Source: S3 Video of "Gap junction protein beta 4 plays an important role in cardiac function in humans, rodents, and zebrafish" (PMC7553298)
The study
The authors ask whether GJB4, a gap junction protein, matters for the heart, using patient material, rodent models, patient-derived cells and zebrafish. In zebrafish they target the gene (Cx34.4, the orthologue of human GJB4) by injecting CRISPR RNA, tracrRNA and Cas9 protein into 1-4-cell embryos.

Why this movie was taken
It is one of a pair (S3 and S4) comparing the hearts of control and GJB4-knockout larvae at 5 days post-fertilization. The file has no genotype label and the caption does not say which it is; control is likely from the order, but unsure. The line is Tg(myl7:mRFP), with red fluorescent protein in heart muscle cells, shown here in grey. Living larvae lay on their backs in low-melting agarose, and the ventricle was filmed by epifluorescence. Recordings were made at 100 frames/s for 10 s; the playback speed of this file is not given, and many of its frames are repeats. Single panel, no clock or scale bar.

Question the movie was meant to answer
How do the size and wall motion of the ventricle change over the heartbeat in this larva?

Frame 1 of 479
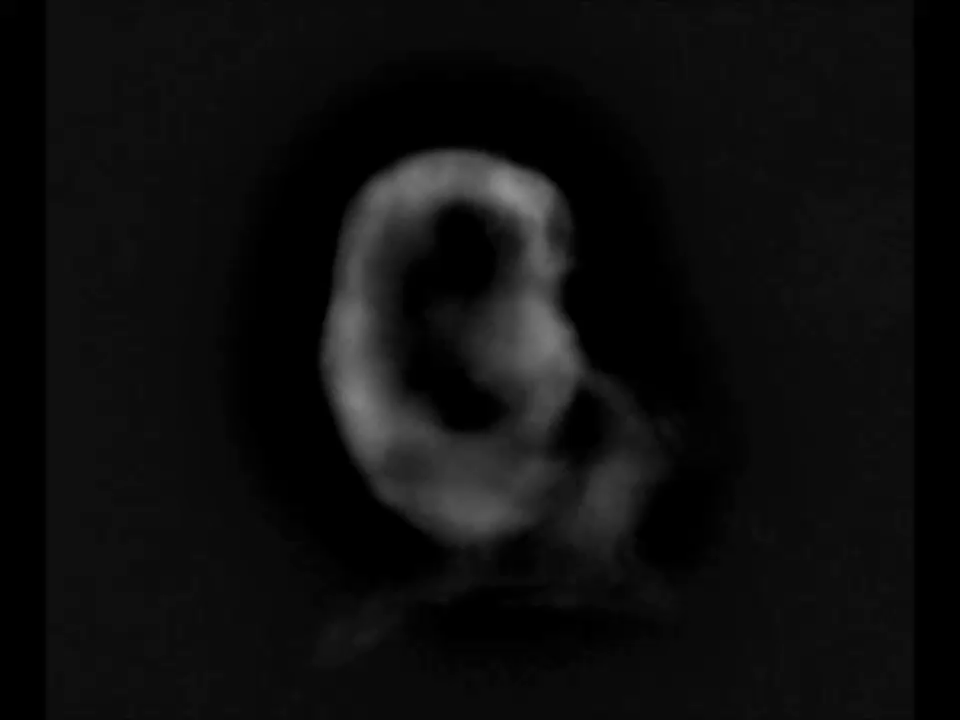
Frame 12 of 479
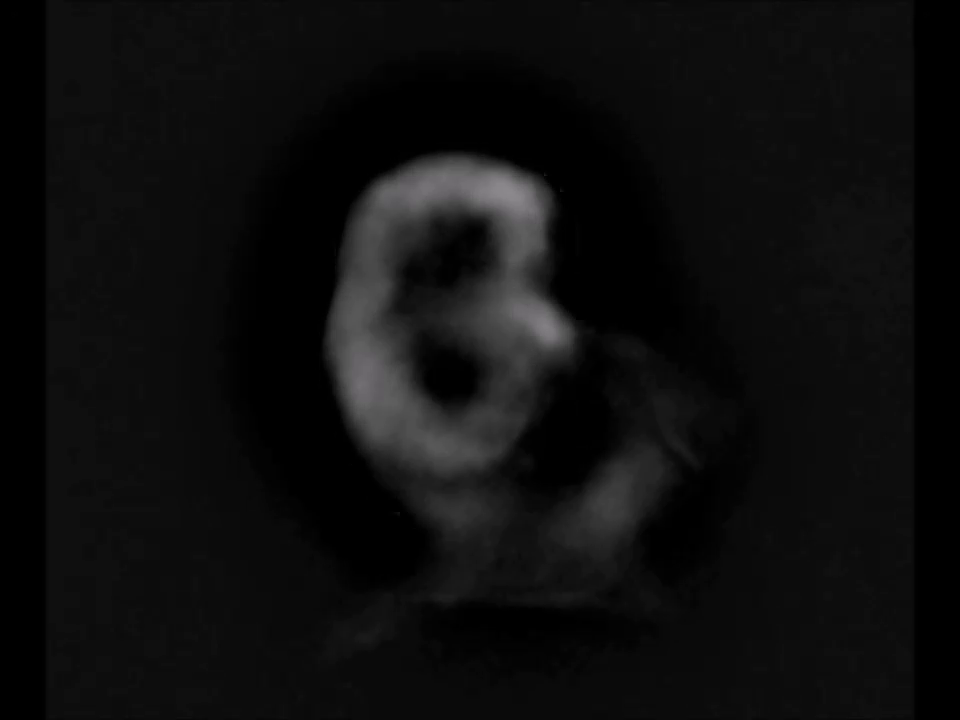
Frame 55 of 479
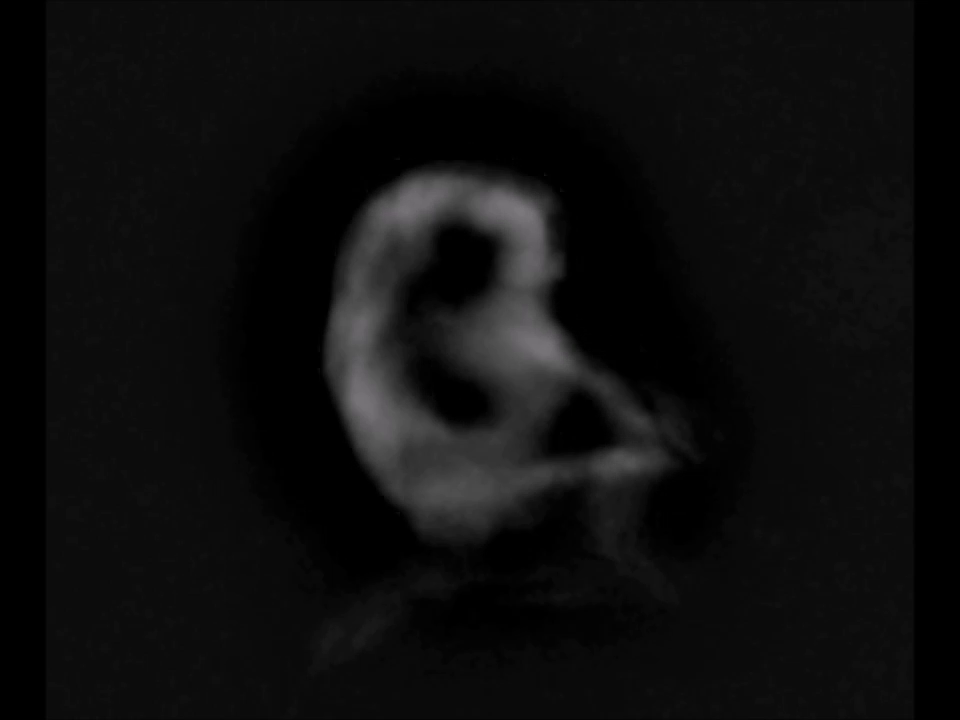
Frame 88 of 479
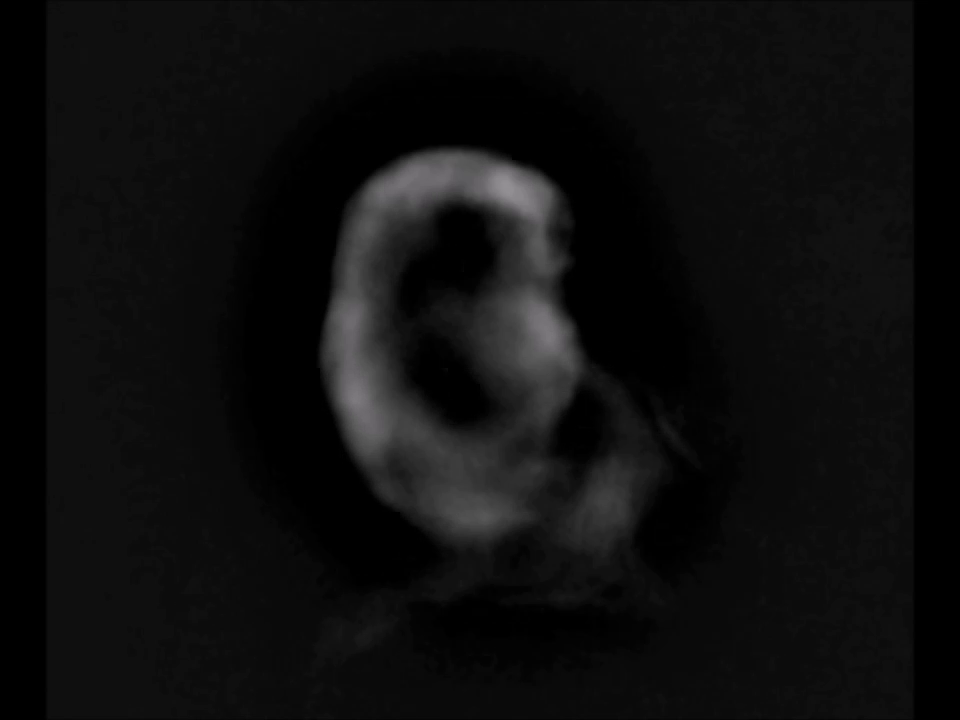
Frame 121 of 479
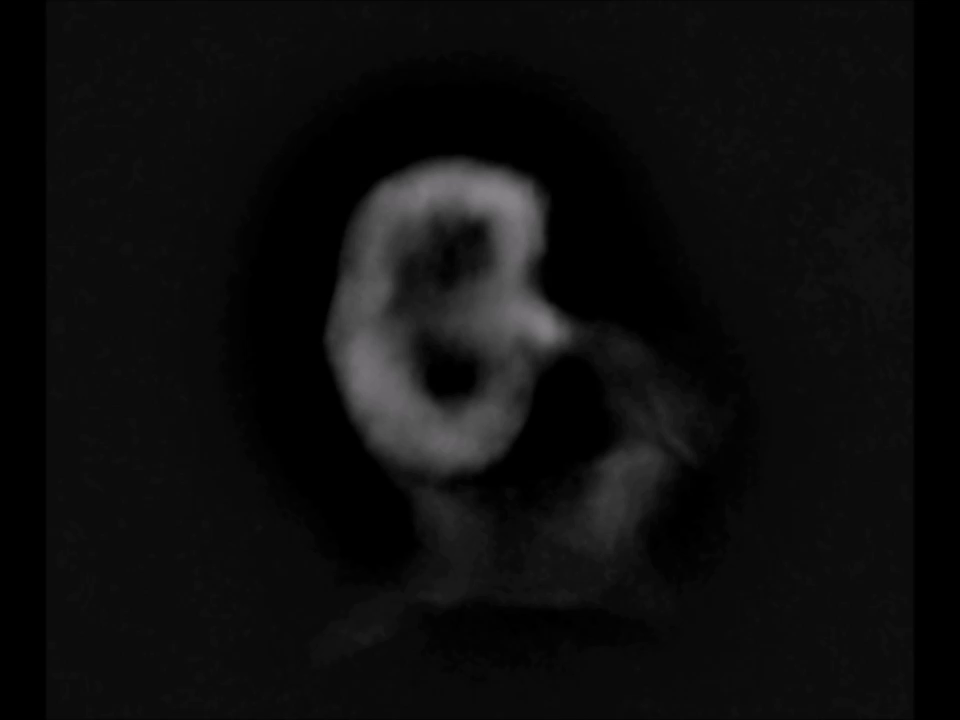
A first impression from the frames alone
Swapping a few neighbouring pictures turns the file into a smooth cycle of about eight pictures per beat, which puts the inferred beat direction in doubt. Seen: in played order the states mostly step smoothly through full with hazy atrium, blurred, smallest with wide atrium, taut triangle, intermediate, full, with a forward jump every three or four pictures (for example 12/27, 55/68, 94/108, 135/148, 175/188, 263/282). Swapping each of those pairs gives a nearly continuous run, e.g. 121, 148, 135, 153, 164, 188, 175, 197, 208 and 252, 282, 263, 295. Inference: the pictures may be neighbouring samples about one eighth of a beat apart with some display-order errors, and not samples about three quarters of a beat apart. The true beat could then run opposite to the notes and summary: the ventricle would close and the atrium would widen quickly, and the slow phase would be atrial emptying with ventricular filling. A constant step of about seven eighths of a beat fits the same reordered sequence, so the images alone do not decide it. The atrial-thickening argument still favours the notes' direction, but haze in epifluorescence can mimic thickening.

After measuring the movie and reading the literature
Heart video's picture order hides beat direction
In both published fish-heart videos about every fourth change of picture is out of step with the others, which points to how the files were made and not to the hearts, and the pictures alone cannot show which way the beat runs.

The deciding tests could not be run: no timestamps, decode order or original recording were available. What follows concerns two heart files, S3 and S4.

S3 holds 44 distinct pictures. They lie on one smooth ring of heart shapes, from full ventricle with small atrium, through smallest ventricle with wide atrium, to the taut-atrium stage and back. The pictures are therefore compatible with a regular beat, and each can be given a phase.

The reader saw something real. Of 43 steps, 32 go forward by 0.24 beat and 11 go back by 0.16, almost always every fourth step; all six example pairs are among the 11. Swapping them makes S3 smoother than any of 2000 random sets of swaps.

The proposed cause fits poorly. Swapped neighbours from an even series should leave a half-length middle step between two long ones; the three forward steps are equal (0.242, 0.240, 0.242), and the swapped series stays uneven. In S4 the odd step also comes every fourth picture, 10 of 10, but swapping makes that series worse. A rhythm tied to picture count in two of two larvae points to the export and not to the hearts.

Uneven skipping during export is the simplest account, but its details are not settled. A 2, 2, 2, 3 rhythm fits both files and would suggest about 100 source pictures. Yet a wider search found no unique ratio, and random step sizes would be fitted by some such rhythm 89% of the time. A periodic reordering more complex than pair swaps also fits S3. I therefore claim only a shared cadence of about four pictures, with uneven export as its likely cause.

The reader's caution about direction stands. Every fit has a mirror image. Wall timing disagrees between edges. A rate argument favours the notes' direction in S3, using a reported larval rate near 4 Hz, but depends on the unproved ratio and gives a high rate in S4. I leave direction at even odds.

The paper gives the recording rate but not how the videos were made; Fig 6A's side strips are too coarse, and S1 and S2 Tables are unrelated. Temporal aliasing in zebrafish heart imaging is already known. What is left is a caution about two files: wall motion, including the 'partial dyskinetic motion' for which they are cited, should be judged from the original recording. Volumes from extreme diameters need not be affected, though I did not test this.

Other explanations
(1) Display-order errors in an otherwise evenly sampled movie (reader's lead): simple pair swaps about 5%; a more complex periodic reordering about 12%. For: swapping smooths S3, and a +4/-3 or +3/-2 reordering fits S3 as well as decimation (R 0.946 against 0.945). Against: equal forward steps and failure of swaps in S4 (constant-step R 0.536, below the unswapped 0.566). (2) Constant step of about 7/8 or 3/4 beat, about 1%: two separate step sizes; played constant-step R 0.688. (3) Irregular beating, about 2%: the odd step is locked to picture count in both larvae (2 of 2). (4) Direction as played (ventricle closes fast), about 50%: the lower ventricular edge would fall in 0.23-0.25 beat and rise in 0.34-0.36, but the right edge gives 0.34 and 0.36 and the top edge 0.52 and 0.36. (5) Direction in the notes, about 50%: if source pictures are 0.1 s apart, S3 would beat at 3.8 Hz, near the reported ~4 Hz, against 6.2 Hz; but that needs the unproved 2.25 ratio, and gives S4 4.7 or 5.3 Hz, which is high.

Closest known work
PMC7720908 (opened, passages) is nearest: temporal aliasing when imaging beating zebrafish hearts. Same: apparent motion may not be true motion. Different: aliasing at acquisition there; here probably at export. New: only the note that these two files share the cadence. PMC8771564 (opened, passages): heart rate about 4 Hz, one 120 ms systole; rate guide only. PMC4263077 (opened, passages): optical gating; nothing on export found. PMC7553298 (source, opened): does not mention it. Five searches found no report on these files.

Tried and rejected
Pair swaps with constant step (uneven in S3, worse in S4). A unique decimation ratio: my first report leaned on 2.25, but the wider search and random two-step control do not support a unique value; 4/5, 8/7 and 3/2 also fit about as well (joint R 0.894, 0.891, 0.877 against 0.892 for 2/3). Thresholded ventricular area unreliable because the mask merges with the atrium. Atrial dark-pocket area opposes ventricular size but gives no direction. Edge timing inconsistent. Fig 6A strips too coarse. A check returned no output and was rerun as a check. S4 phases are noisier (one small backward step among the small ones).

